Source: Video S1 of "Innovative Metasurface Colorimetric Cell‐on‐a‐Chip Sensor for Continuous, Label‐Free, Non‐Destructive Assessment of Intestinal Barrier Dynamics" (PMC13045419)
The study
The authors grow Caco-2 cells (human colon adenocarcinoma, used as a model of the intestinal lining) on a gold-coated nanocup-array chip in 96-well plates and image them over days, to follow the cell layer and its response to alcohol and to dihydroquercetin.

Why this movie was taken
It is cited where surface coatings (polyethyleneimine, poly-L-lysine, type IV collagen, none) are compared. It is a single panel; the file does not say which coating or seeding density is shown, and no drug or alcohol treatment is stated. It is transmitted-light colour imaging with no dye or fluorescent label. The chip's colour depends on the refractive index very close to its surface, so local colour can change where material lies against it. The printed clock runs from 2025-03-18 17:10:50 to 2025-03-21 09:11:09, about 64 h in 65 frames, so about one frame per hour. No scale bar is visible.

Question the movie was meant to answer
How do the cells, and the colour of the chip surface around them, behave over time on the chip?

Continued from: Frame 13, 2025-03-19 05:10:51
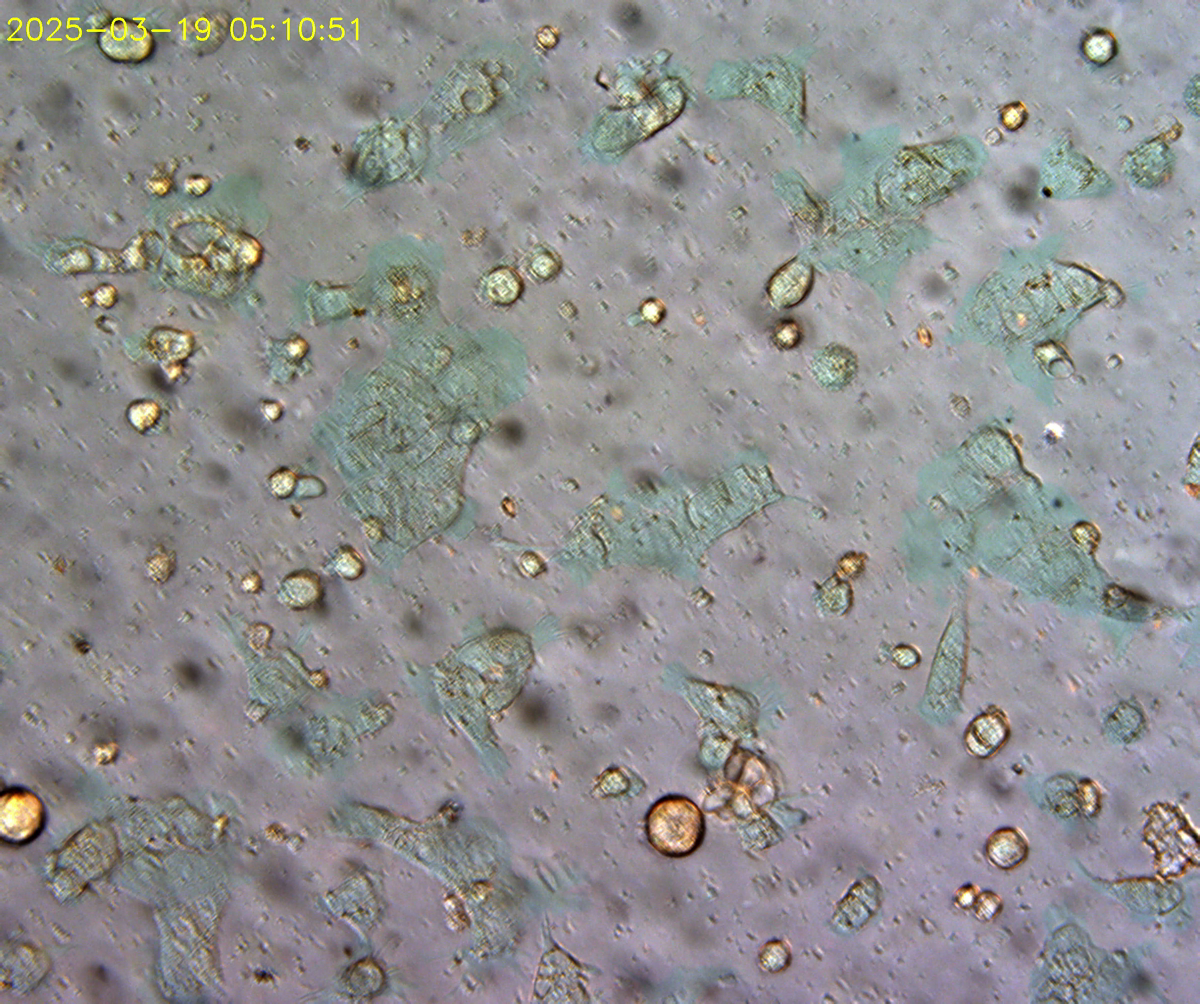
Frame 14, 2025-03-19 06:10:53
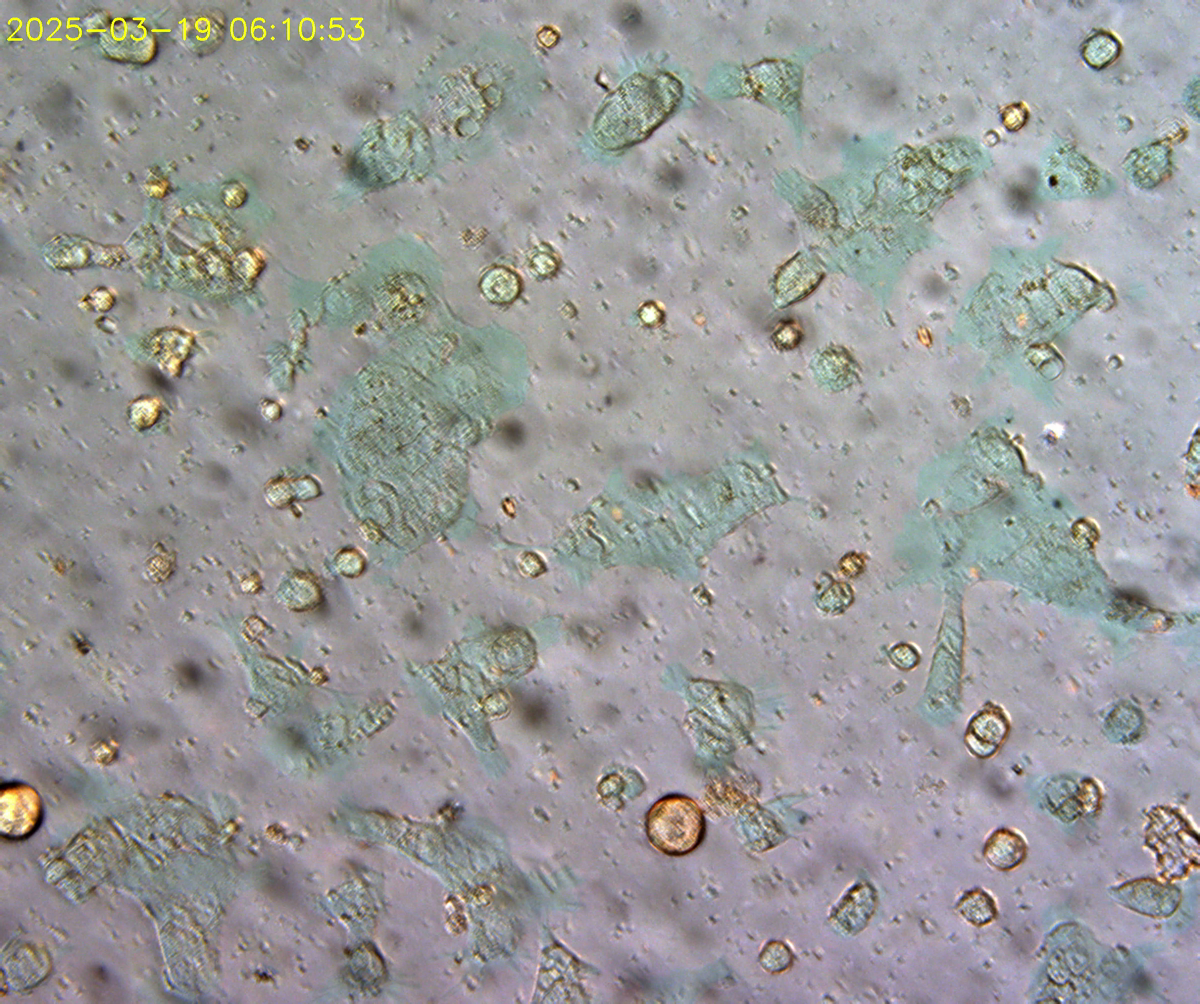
Blebbing is proving reversible here, so the cortex can bulge and then be pulled back without the cell dying. The lobed cell near the top has retracted its lobes into a smooth oval body on its footprint, so my suggestion of early death there now looks wrong. At lower right, the paired refractile bodies are again a single round one, which argues against completed division or fragmentation. Lobes now rise from a cell in the neighbouring top pair, probably another round of actomyosin-driven blebbing, although its footprint persists.

Islands still gain by contact. The upper-right teardrop lies more closely along its group and is less refractile; the slender cell below the right-hand sheet now joins it through a broader colour-shifted neck. Left of the main island, a compact cell elongates toward its upper edge. At lower left, a bulging cell loses its distinct rim as it flattens into its sheet. The clearest loss is at lower centre: the swollen, vacuolated body collapses to flat granular debris within this single hour, as a cell does when its membrane gives way, and the cell above it broadens.

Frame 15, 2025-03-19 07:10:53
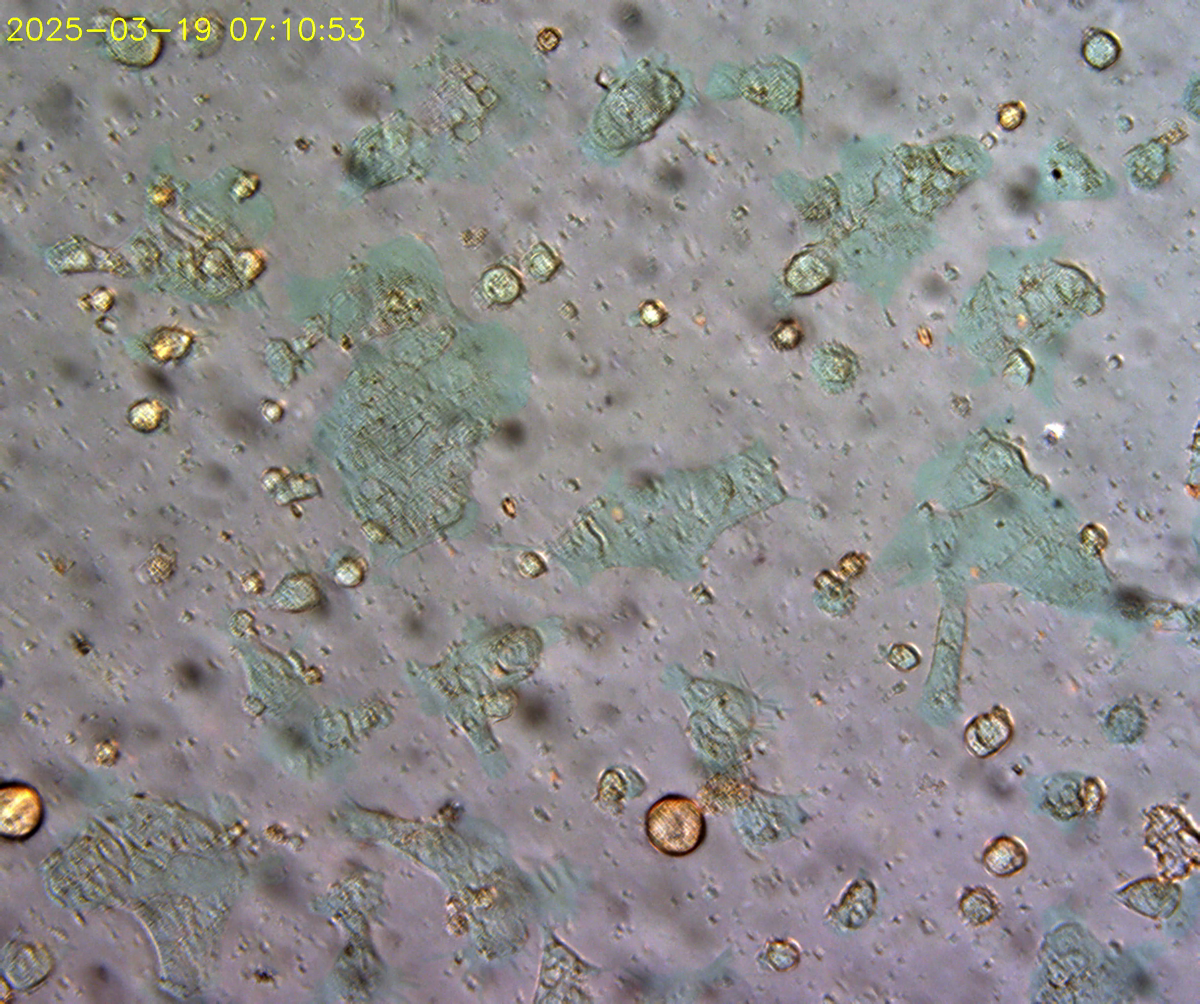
Islands are now consolidating from within, by holding attached cells and flattening, rather than advancing over bare chip. Below the right-hand sheet, the slender cell's neck has widened and its outline continues up into the sheet, yet its far end has not moved. It is therefore stretched between two anchorages, so tension in it may be rising, and it is not yet being drawn in. The curved border above it sharpens, perhaps a cell edge overlapping or under tension, though no junction can be identified. At lower left, the bulging cell flattens further into its sheet, and below the adjoining island two compact cells become more clearly linked.

Contact does not guarantee flattening: the upper-right teardrop has rounded up again with a stronger rim, staying tethered to its group by a narrow strand, so I overstated its integration. Just right of it, the body below the large upper-right footprint still carries its clear lobe, but the lobe's rim has faded and the refractile part cups it as a crescent. That resembles its shape on the first evening, so it is probably still blebbing slowly. Left of the main island, the elongating cell has contracted into a compact body. No completed division is evident.

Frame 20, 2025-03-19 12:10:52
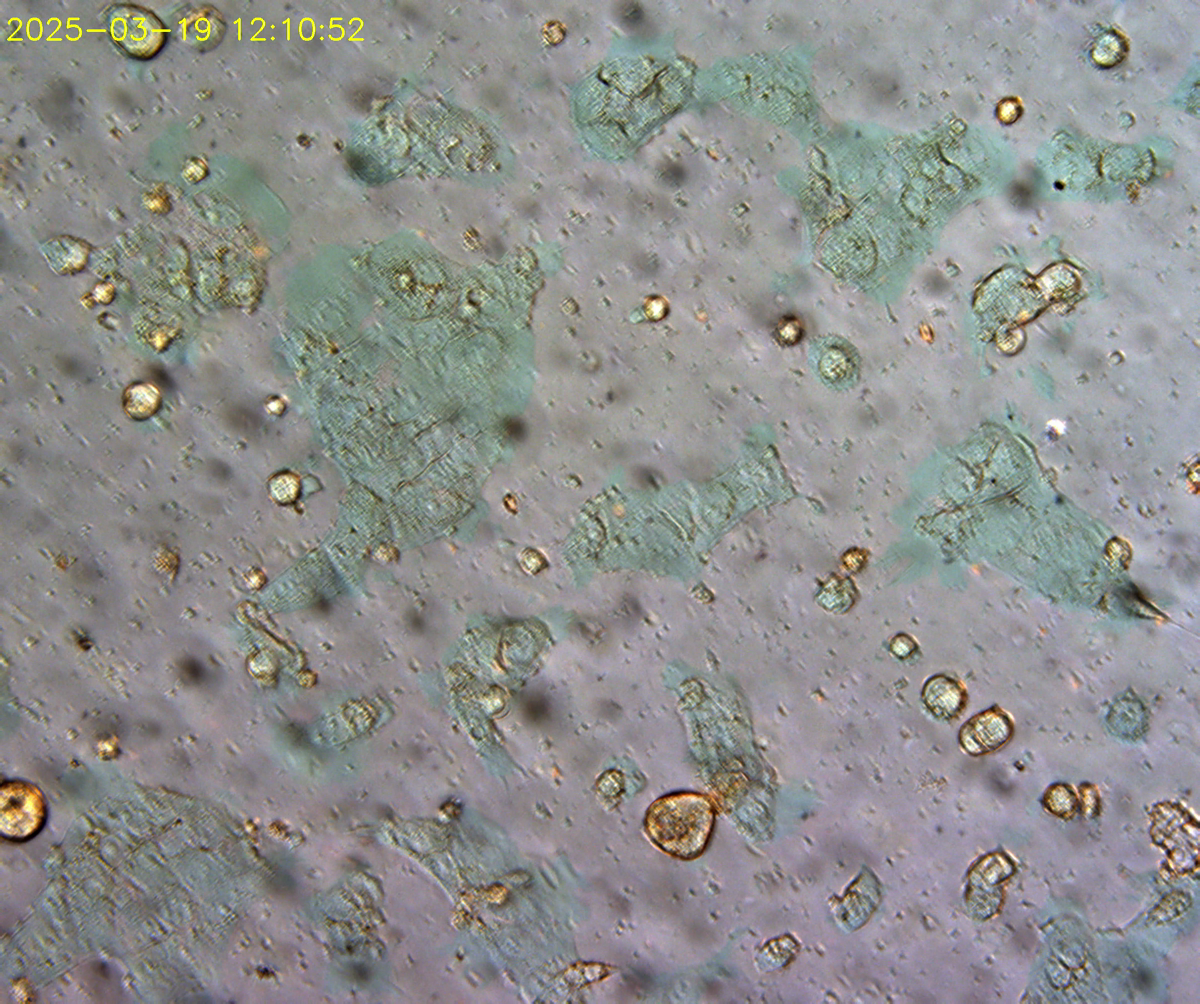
The population is splitting: cells that join islands flatten and stay, while several at group margins lose their grip. The slender cell below the right-hand sheet broke from it within the first hour, recoiled to a point on its fixed far end and was a ball an hour later with almost no colour-shifted footprint. Fast recoil suggests actomyosin tension broke a weak junction, and basal contact with the gold then failed. The group on the large upper-right footprint held for about three hours, then contracted into refractile, rounded bodies, leaving faint patches that may be membrane or matrix.

Recruitment still dominates elsewhere, and by now the colour shift covers about 30% of the field. Two round cells beside the main island pair up, then flatten into its upper edge, and an oval cell becomes a tail below it. The teardrop finally integrates, and the top groups now form one linked band. At lower right, a round cell becomes an unequal dumbbell at 10:10 and a single oval again an hour later, so blebbing fits better than division; by 12:10 it has closed up against the round cell beside it.

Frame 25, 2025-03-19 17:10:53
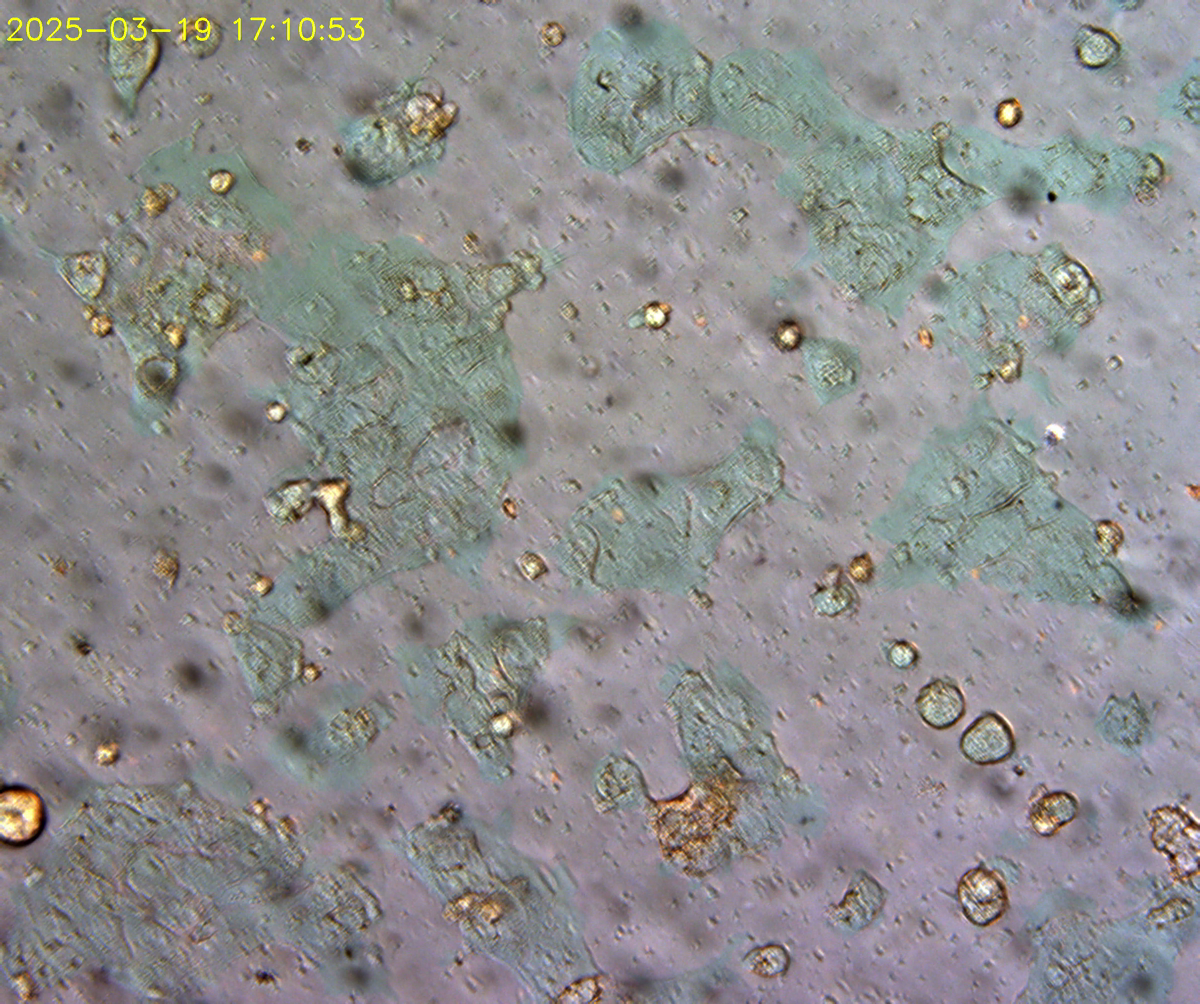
Island fusion now accompanies the first candidate for cell division. At the main island's lower-left edge, a flattened cell compacts over two to three hours into a bright sphere, becomes two nearly equal, touching bodies an hour later, then a branched shape reaching its neighbour. Mitotic rounding, cytokinesis and daughter respreading would look like this. However, each body is only about 0.6 of the sphere's width, so if they are round the two hold roughly half its volume. Shrinkage with blebbing or fragmentation therefore remains as likely, and chromosomes are unseen.

The main island's upper-left lamella meets the left group by about 14:10, and their footprints merge, probably as cadherin contacts form. A round cell then flattens onto that group's lower tip. The top band reaches its right-hand neighbour.

The contracted upper-right group has spread again, so its loss of grip was temporary. The isolated group near the top instead rounds up partly around 15:10. At lower centre, the large refractile body settles against the adjoining island as a granular mass; spreading of a clump or collapse could explain this.

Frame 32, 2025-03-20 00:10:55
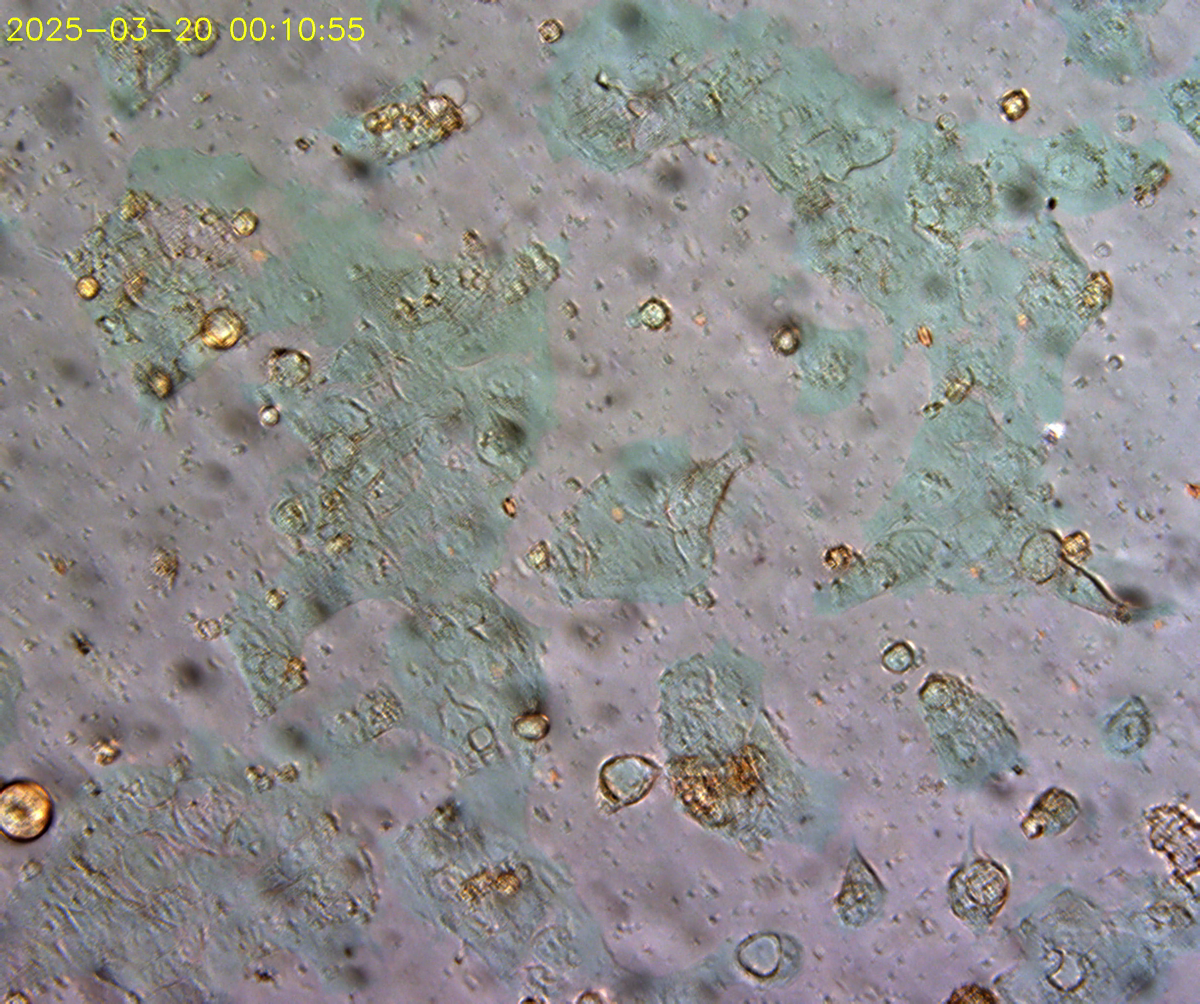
Separate islands are becoming one tissue network, mainly because marginal lamellae meet and hold; the colour shift now covers about 40% of the field. By about 21:10 the upper-right group joins the top band and the right-hand sheet, leaving a bare slit where closure is incomplete. The main island meets the group below it over the same period, and their footprints link to the next island down, probably through cadherin contacts. Late attachment continues: two round cells at lower right meet and flatten together by 19:10.

The suspected daughters at the main island's lower-left edge have already merged by 18:10 into one granular patch that stays in the island, so two cells were never resolved and division remains unproven. The lobed cell beside them rounds up around 20:10 to 21:10, then flattens. The central group's right arm contracts around 22:10, then stretches out again with a taut edge, showing that attached cells can still round up reversibly.

Beside the lower-centre granular mass, a cell develops a large clear compartment by 21:10 while its neck thins. An intracellular lumen or degenerative swelling could explain it; VAC-like vacuoles, inward-facing apical compartments, have been induced in Caco-2 by removing calcium (PMC13547361). The isolated top group's blebs persist for hours over a shrinking footprint, making death likelier there.

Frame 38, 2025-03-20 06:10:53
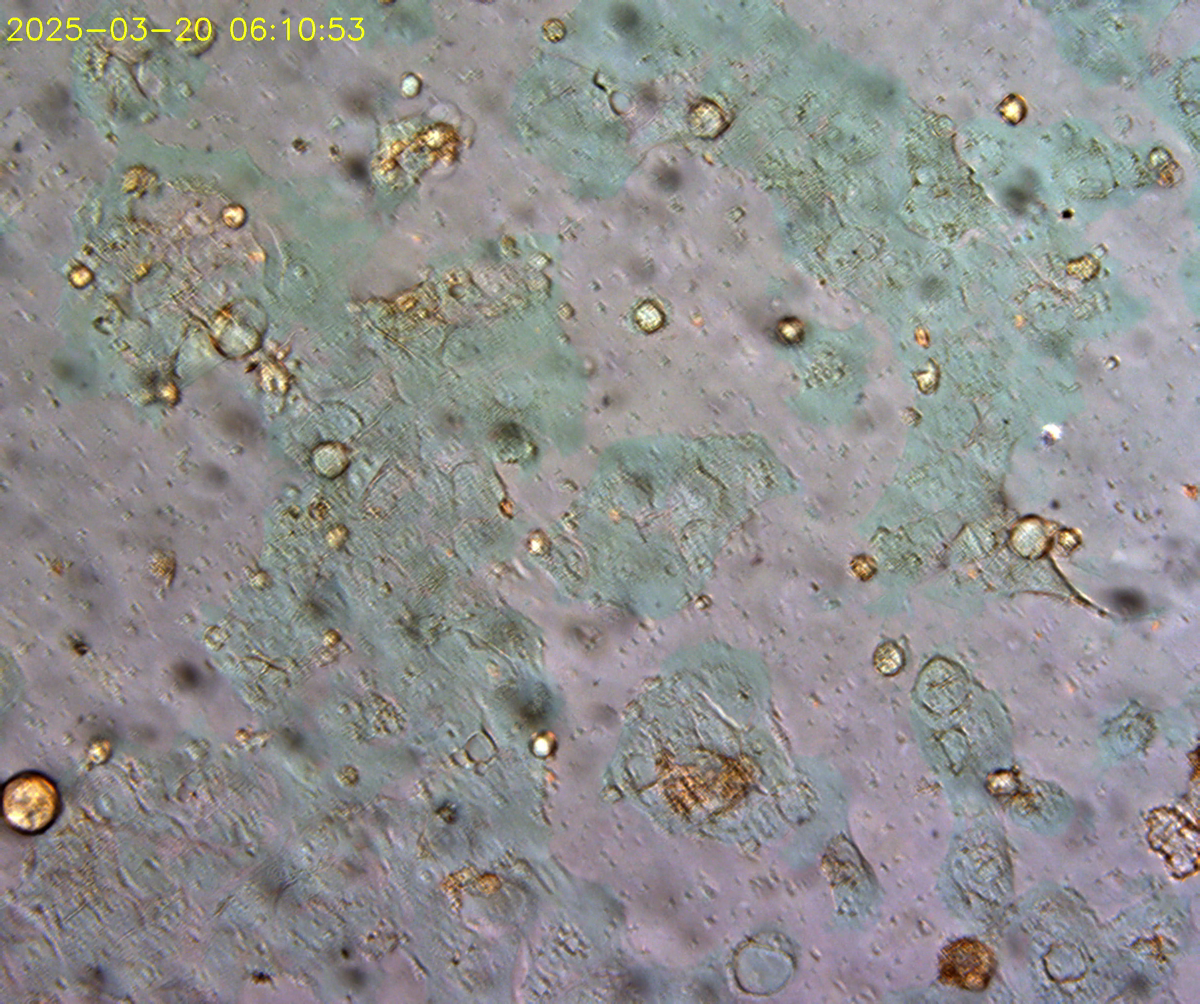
Recruitment begins with a thin process, then the cell body follows. At lower right, a round cell's fine process touches the spread oval group by 01:10, widens to a cone within an hour, and by 03:10 the body is flattening with a joined footprint. Probably integrin and cadherin contacts held, then actin filled in behind. Its bilobed neighbour flattens against the group by 05:10. The lower-centre cell with the clear compartment is drawn into the adjoining island, making degenerative swelling less likely.

Closure continues: the right-hand network's slit fills and the central group's taut edge relaxes. But the main island's upper edge bunches up, exposing bare chip.

Attached cells also round up. One in the right-hand sheet's corner re-flattens within about two hours, possibly mitosis. Two others, in that sheet and the main island, stay round for about five, suggesting mitotic delay or extrusion; no daughters are seen. A top-band cell rounds in the last hour. The isolated top group extends a long lobe and ends beside a separate small sphere, perhaps shed, favouring death.

